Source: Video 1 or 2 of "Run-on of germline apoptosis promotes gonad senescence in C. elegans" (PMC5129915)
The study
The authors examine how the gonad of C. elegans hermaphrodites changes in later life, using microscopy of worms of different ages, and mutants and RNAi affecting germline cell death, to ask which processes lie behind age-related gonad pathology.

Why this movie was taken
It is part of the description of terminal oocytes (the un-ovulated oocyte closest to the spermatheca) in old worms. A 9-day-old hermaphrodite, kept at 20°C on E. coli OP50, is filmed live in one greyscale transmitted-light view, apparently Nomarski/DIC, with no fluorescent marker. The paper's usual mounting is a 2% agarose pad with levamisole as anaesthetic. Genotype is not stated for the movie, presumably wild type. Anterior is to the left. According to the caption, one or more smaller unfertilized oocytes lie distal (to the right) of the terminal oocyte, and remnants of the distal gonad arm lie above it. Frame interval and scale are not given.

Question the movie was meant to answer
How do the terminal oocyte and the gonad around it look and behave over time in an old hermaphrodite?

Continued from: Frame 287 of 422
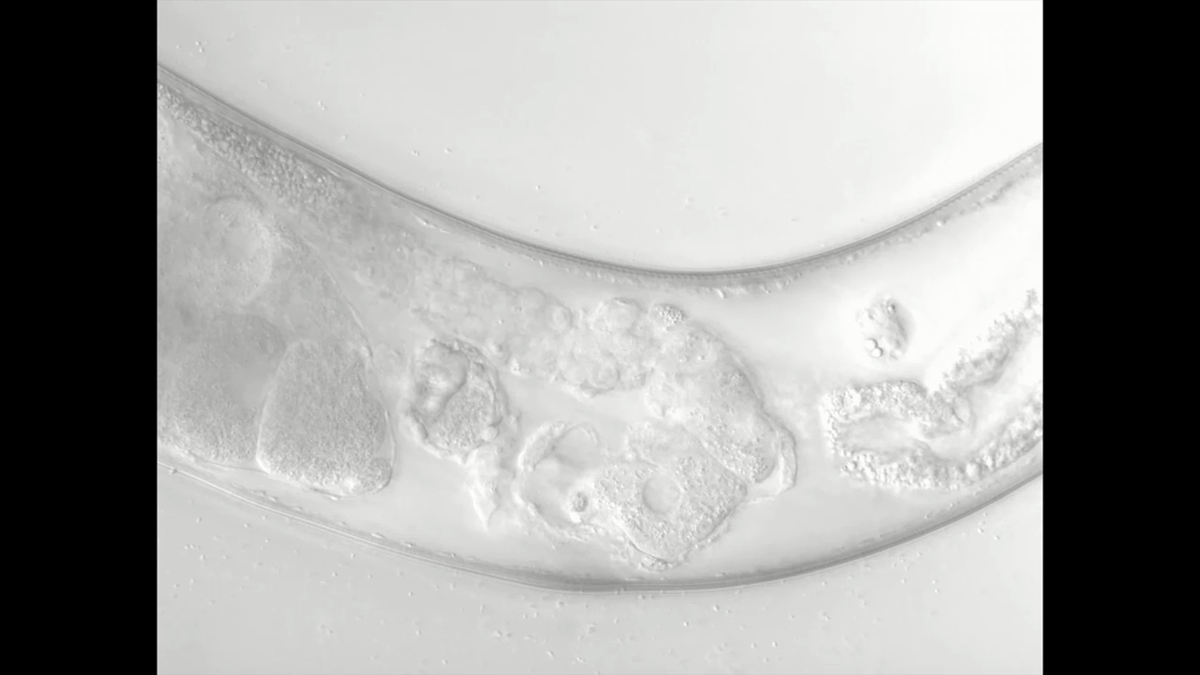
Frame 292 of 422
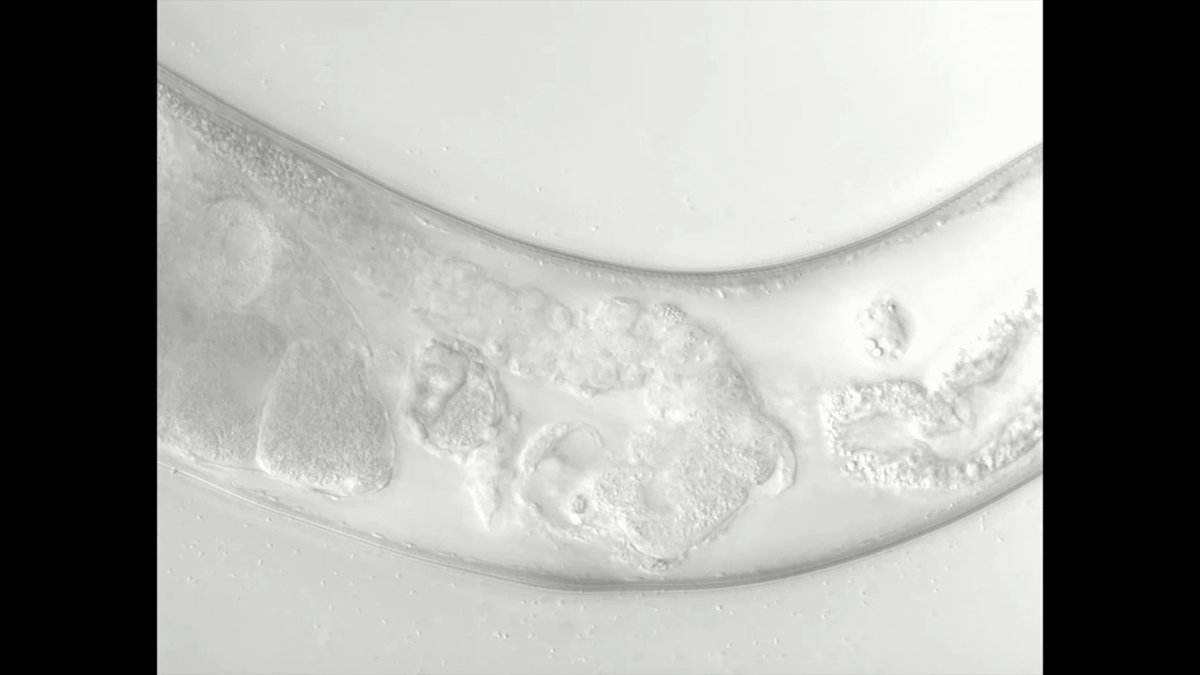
The wall contraction continues for a few more frames and the terminal oocyte's nucleus drops out of clear view, but this is not yet evidence of maturation. The neighbour's end is pushed further ventrally and the contour above the flap stays pinched. The nucleus is round and bounded at first, then the faint ring inside it becomes clearer, and its edge fades step by step until only a poorly defined pale patch remains among the granules. More granules come into view across both cells, and their border becomes harder to follow.

The intestine and the uterine masses keep their appearance over the same frames, so the microscope's focus has not drifted. The likeliest reading is that the contraction has rolled or tilted these two cells, moving the nucleus out of the plane being viewed. Envelope breakdown remains possible, but the oocyte keeps its angular outline and distal contact, does not round up, and is not squeezed toward the spermatheca. If the round nucleus returns, breakdown is excluded.

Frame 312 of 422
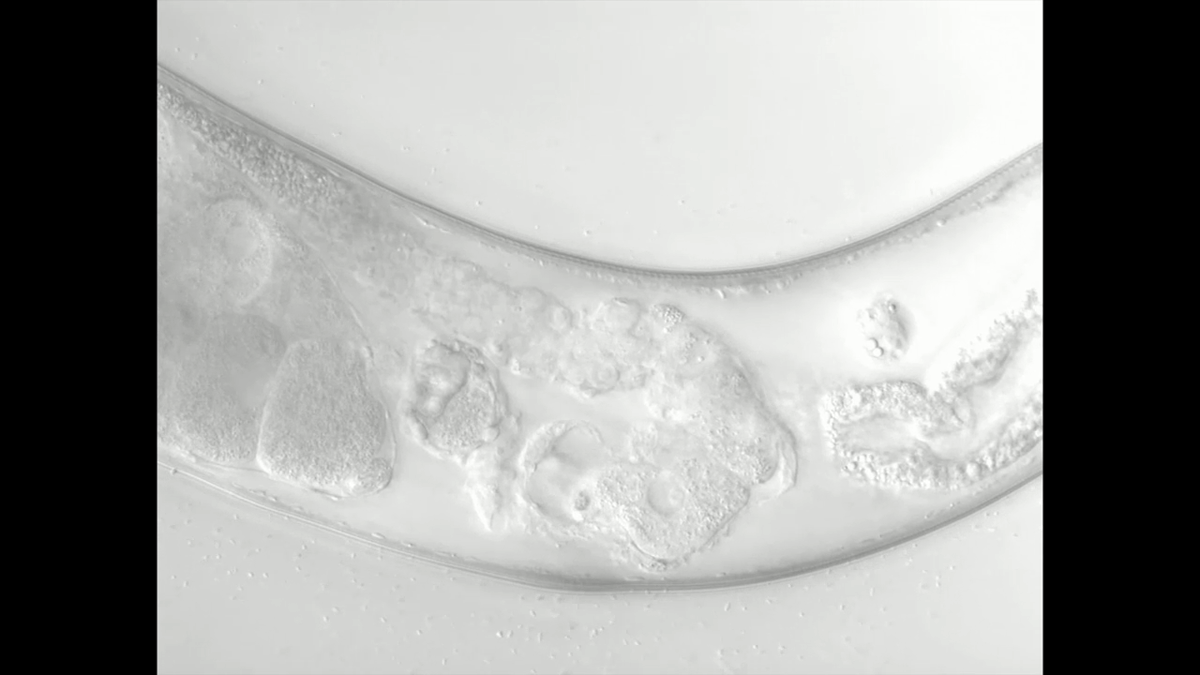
The terminal oocyte is still arrested: its round, bounded nucleus comes back, so the disappearance in the last note was not envelope breakdown. As the interval starts, the proximal half and nucleus shift distally within a few frames, by nearly a tenth of a nuclear diameter, much as they did in an earlier squeeze, and the proximal tip is then lifted slightly dorsally. The nucleus emerges after this shift, from a vague pale patch to a smooth, granule-free sphere with a faint ring inside it. A broken envelope would not be expected to re-form like this in an oocyte that shows no other step of maturation.

The border with the granular distal neighbour also becomes easier to follow, so the two cells have not fused. Wall and neighbour creep slowly distally as the inward kink smooths out. Nucleus, border and wall recovering together fit cells rolling back as tension eases.

The oocyte keeps its angular outline, and most of the distal remnant and the uterine masses are essentially unchanged.

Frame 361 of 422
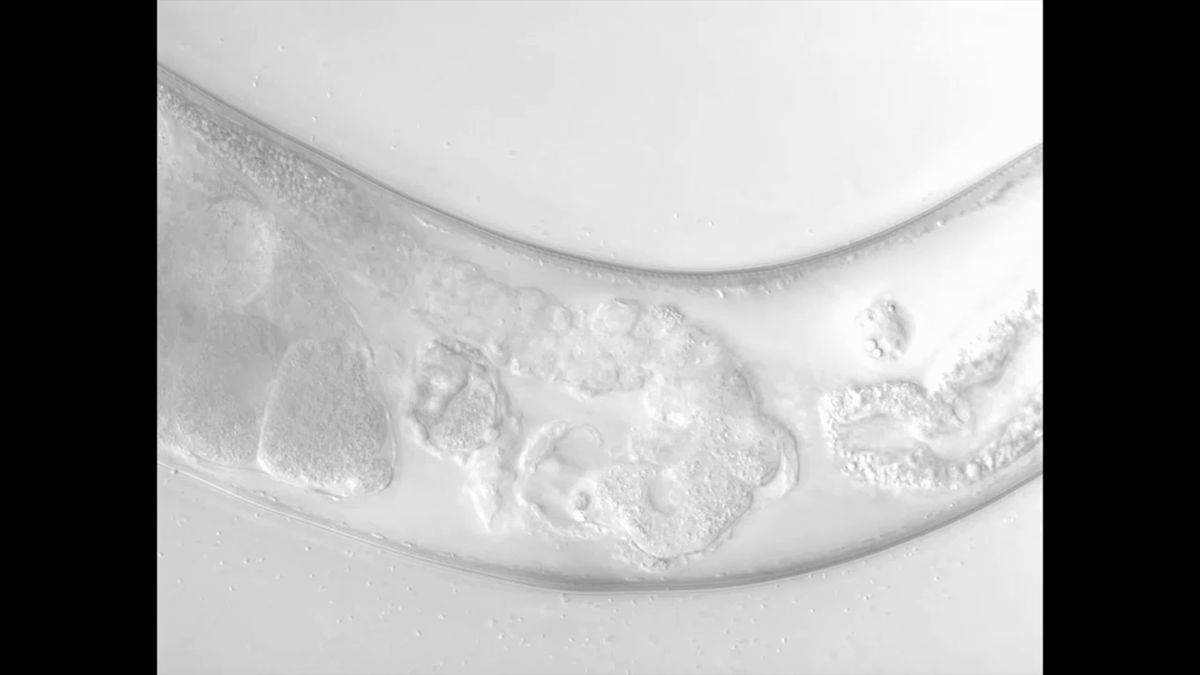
The gonad is fairly quiet at first and then contracts abruptly near the end. An early, small exception is a lift of the oocyte's ventral flank away from the body wall, over about five frames, during which the ring inside the nucleus becomes clearer; a slight distal shift of the cell follows some ten frames later. Otherwise the terminal oocyte and its distal neighbour hold their shapes. Within the last few frames the outer contour of the arm pinches inward just above the flap, and the neighbour's end and the oocyte's distal corner are pushed ventrally together by about a sixth of a nuclear diameter, distorting the border between them.

This closely repeats the earlier wall pinch, at the same site and in the same direction, but now the nucleus stays in view. The intestine and uterine masses do not move, which strengthens the case for real mechanical pulling. A local pinch with the cells beside it displaced fits a short contraction of residual sheath, although the sheath itself is not resolved.

The nucleus remains bounded and nearly in place, so the force neither accompanies maturation nor expels the oocyte. The uterine masses show no clear change.

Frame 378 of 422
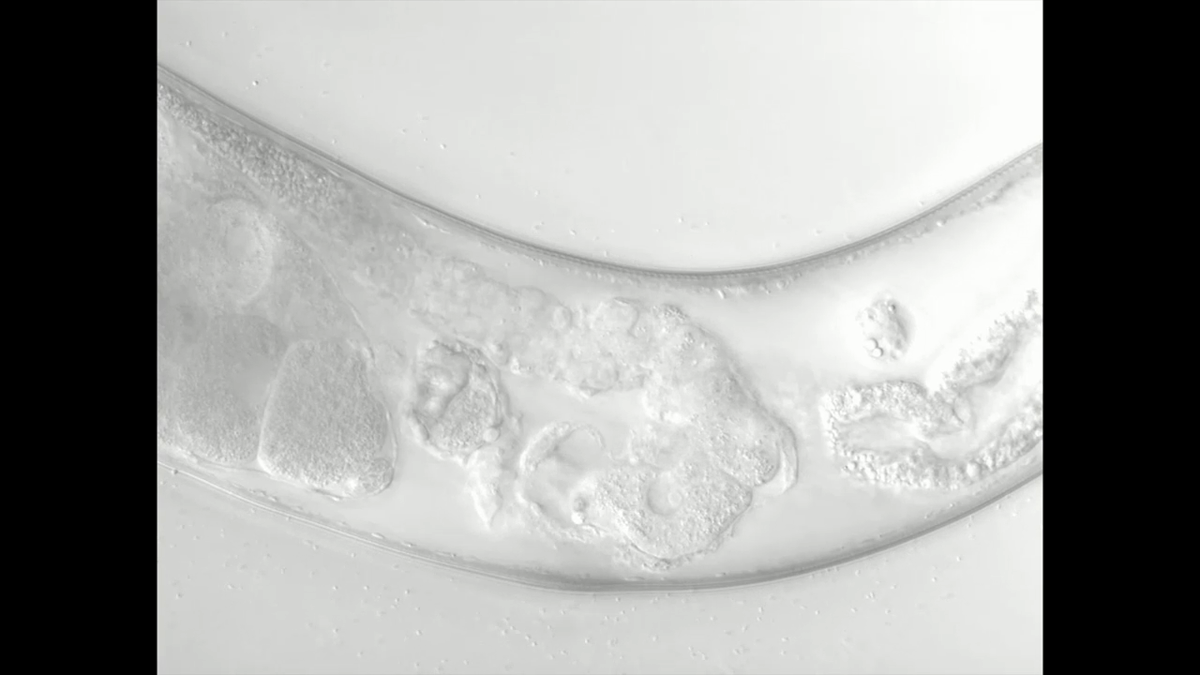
The gonad wall relaxes after the contraction. The inward pinch above the flap deepens for a frame or two more, then opens over roughly the next ten frames until the contour is smooth. The neighbour's swollen end settles only partly, becoming a broader, less protruding shape against the flap, and the terminal oocyte's distal corner creeps part of the way back while keeping its contact. A quick pinch, slow recovery and no tearing or rupture are what a short contraction of residual sheath would leave, although the sheath is still not resolved.

Late in the interval the oocyte's proximal end begins to move proximally over the small granular body, toward the hollow compartment, perhaps as cytoplasm is pressed that way.

The nucleus becomes more evenly round, with a faint inner ring, so arrest continues through the cycle of pulling and release. Most of the distal remnant and the uterine masses do not visibly change.

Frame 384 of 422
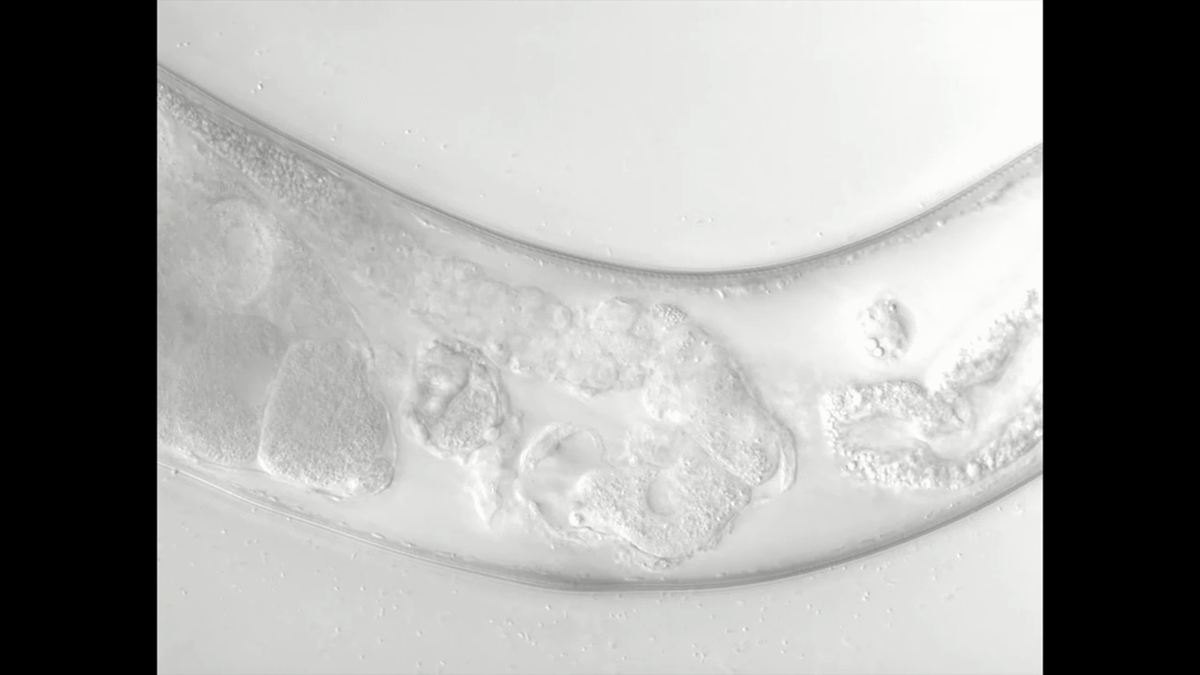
The terminal oocyte and its neighbour are abruptly displaced at both ends. Within about four frames the distal corner and the neighbouring cell move dorsally, by about an eighth of a nuclear diameter, undoing most of the ventral displacement left by the last wall contraction. The border between them becomes straight and sharp. At the same time the oocyte's proximal end pushes proximally and ventrally over the small granular body, largely covering it, and the wall of the hollow compartment beside it shifts. The new arrangement then holds.

The distal part could be recoil or a pull in the opposite direction; its abruptness, and the simultaneous thrust at the other end, favour a fresh contraction. Moving toward the compartment is the direction ovulation would take, but the cell advances only slightly, does not round up and does not enter.

The nucleus stays in place. Its distal edge fades while its proximal edge stays clear, probably because the cell has rolled, since the intestine is unaltered. Similar losses have reversed, so this is not evidence of envelope breakdown. The uterine masses are unchanged.

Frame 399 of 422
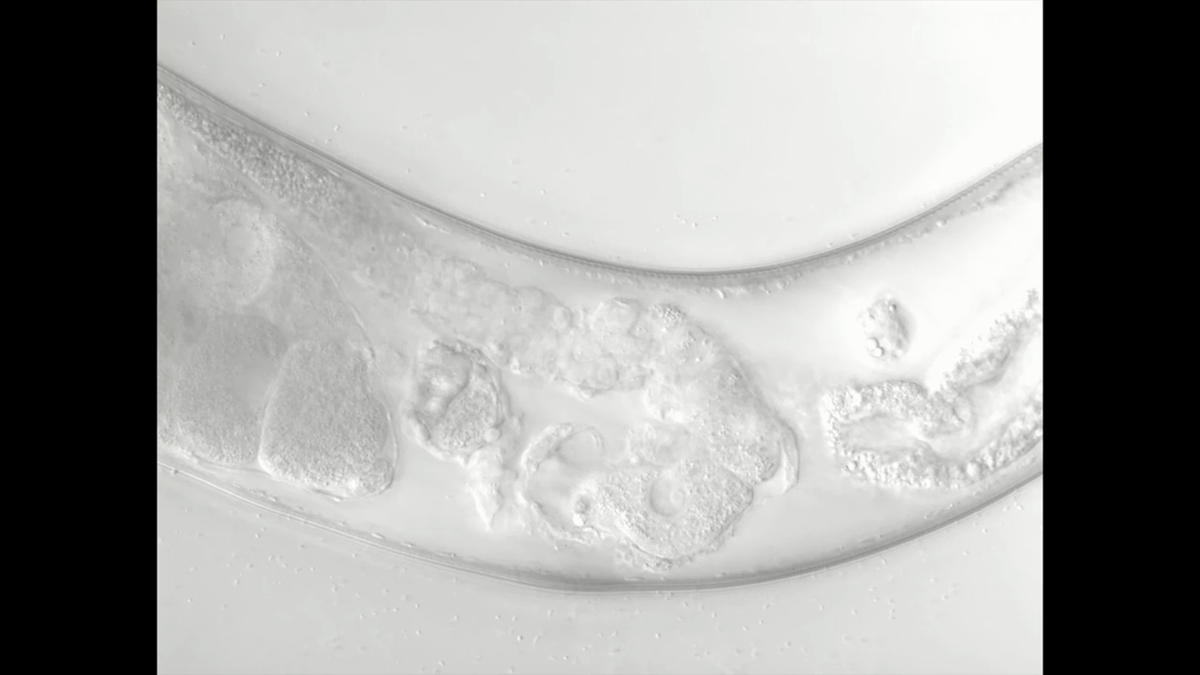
The terminal oocyte gives back its small advance. Over several frames its proximal end withdraws distally from the small granular body, by nearly a tenth of a nuclear diameter, and the body comes back into view; the nucleus and distal corner shift distally with it. As this happens the neighbour's end rounds against the flap and its border with the oocyte becomes shorter and more bent. The wall above the flap does not pinch this time but moves slightly outward and evens out. The rest of the interval is quiet.

Release of the force that pressed the proximal end forward would explain the withdrawal, with the neighbour reshaped as the oocyte slides back against it; rolling of the two cells probably contributes to the changed border. The advance was therefore reversible, like the earlier deformations, and brought the oocyte no closer to ovulation.

The nucleus regains an even round outline with a faint inner ring, so its fading edge in the last note was not envelope breakdown, and arrest continues. The distal remnant and uterine masses do not visibly change.

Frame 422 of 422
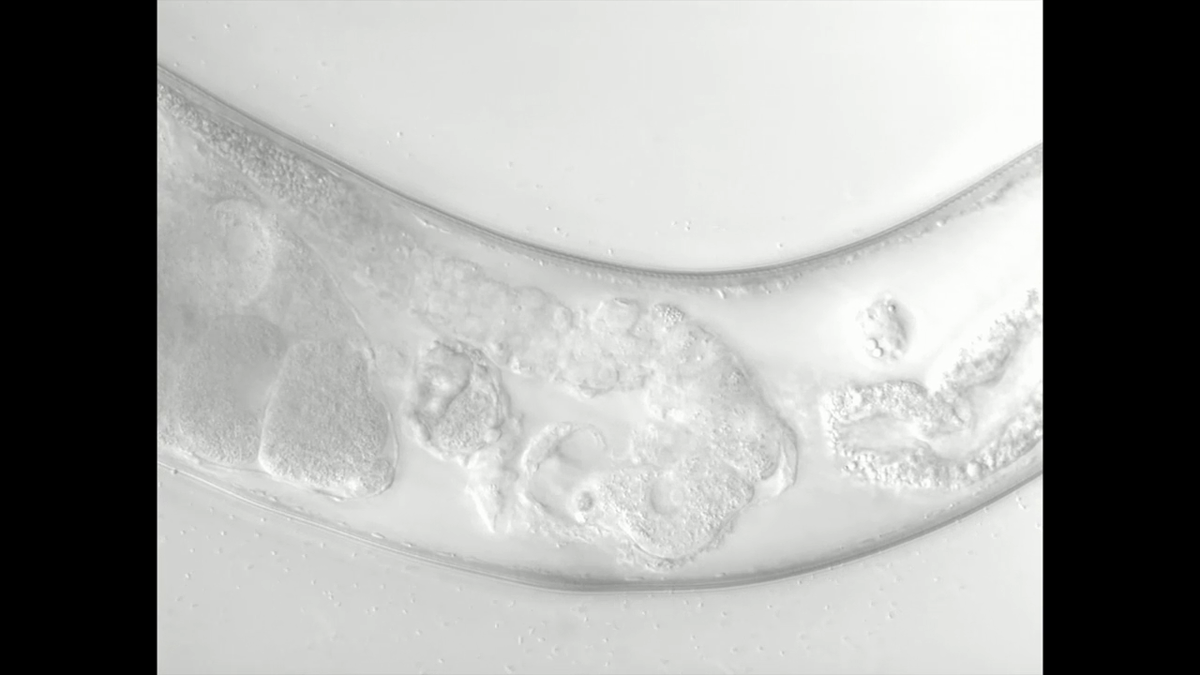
The terminal oocyte ends the recording as it began, stalled in the arm and apparently still arrested. It drifts slightly distally early in the interval and then rests. In the last few frames a new tug begins: its distal corner and the neighbouring cell are drawn dorsally, by nearly a tenth of a nuclear diameter so far, the direction of several earlier pulls. The movie stops before it peaks or relaxes.

The nucleus becomes paler and less sharply edged while granules appear across both cells, but a granule-free region with a faint inner ring remains. The intestine stays sharp, so the cells have probably rolled rather than the focus having moved. Similar fading reversed before, so it is not evidence of envelope breakdown, although recovery cannot be seen here.

Overall, the movie shows an oocyte that is intact but reproductively idle, repeatedly and briefly deformed without being ovulated. Pulls at its distal corner, pinches at its proximal end and contractions of the wall by the flap are local, quick to start and often slow to recover, which fits spasmodic contraction of the residual sheath. The distal remnant and uterine masses keep their form, so any continuing atrophy is too slow to register.

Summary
In a young hermaphrodite, sperm signals trigger oocyte maturation and contraction of the gonadal sheath, which drives the oocyte into the spermatheca. In this 9-day-old worm, sperm are probably exhausted, and the terminal oocyte stays in a shrunken, disordered arm throughout frames 1–422. It is not inert. Its distal corner is tugged proximally and dorsally near frames 68, 102, 115, 218, 229 and 277, and another such pull is starting at 422. Its proximal end is pinched near frames 80, 154, 166 and 240, and the cell is pushed distally near 173 and 293. The gonad wall by the flap contracts near frames 287 and 361. Around frame 379 the neighbour recoils and the oocyte's proximal end advances slightly, then withdraws by 394. Most shifts last a few frames and are at most about a fifth of a nuclear diameter; recovery can take more than twenty frames. The intestine and uterine masses stay nearly still, so the movement belongs to the gonad and is not a focus change or whole-body motion. The nucleus fades around frame 292 but returns by 312, so arrest probably persists.

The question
The movie answers the behavioural part well. A granular, angular oocyte with one round nucleus lies below a lumpy distal remnant (frames 1, 145 and 265) and is moved repeatedly and mostly reversibly, without ovulating. The authors attribute such motility to spasmodic contractions of the gonadal sheath. Local pulls, shared by the oocyte, its neighbour and the wall (frames 115, 287 and 361), support that, although no sheath cell is resolved and nothing reports its activity. Their companion movie of a second worm likewise shows motion concentrated on the terminal oocyte. Recovery of the nucleus by frame 312 rules out envelope breakdown at 292; its final fading at 422 is unresolved. The residual spermatheca should lie between the oocyte and the uterine masses, where there is a hollow compartment and a folded, round body, but which one it is cannot be settled here. Without a frame interval or scale, contraction rate and speed are unknown, and the movie cannot show how this pathology developed.

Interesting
First, the tugs recur at two separate sites, the distal corner by the flap and the proximal end by the hollow compartment, and each can act while the other rests. This could mean that sheath cells still contract but no longer act together. I am confident of the two sites, but only moderately of the source. Calcium imaging in the sheath with timed recordings, with and without levamisole, could test it.

Second, a faint ring is visible inside the oocyte nucleus from about frame 174, often clearly (frames 200, 289, 312, 378 and 399). It could be a retained nucleolus. The nucleolus normally disappears in the most mature oocytes (PMC3388055), so retention would suggest that this oocyte stalled before full maturity. Confidence is low without a marker. A fibrillarin reporter would test it. Injected major sperm protein can restart ovulation in older, sperm-depleted hermaphrodites (PMC7340503), so mating or injection would show whether this oocyte can still respond.

Third, the intestine is thin inside a wide, clear body cavity, while large masses fill the probable uterus. Other work finds that the ageing gut converts its own biomass into yolk (PMC6108400), so this gut may have lost mass that way. The thinness is clear here, but the cause is a guess. Following tagged vitellogenin and gut width with age, with and without vitellogenin RNAi, would test it.

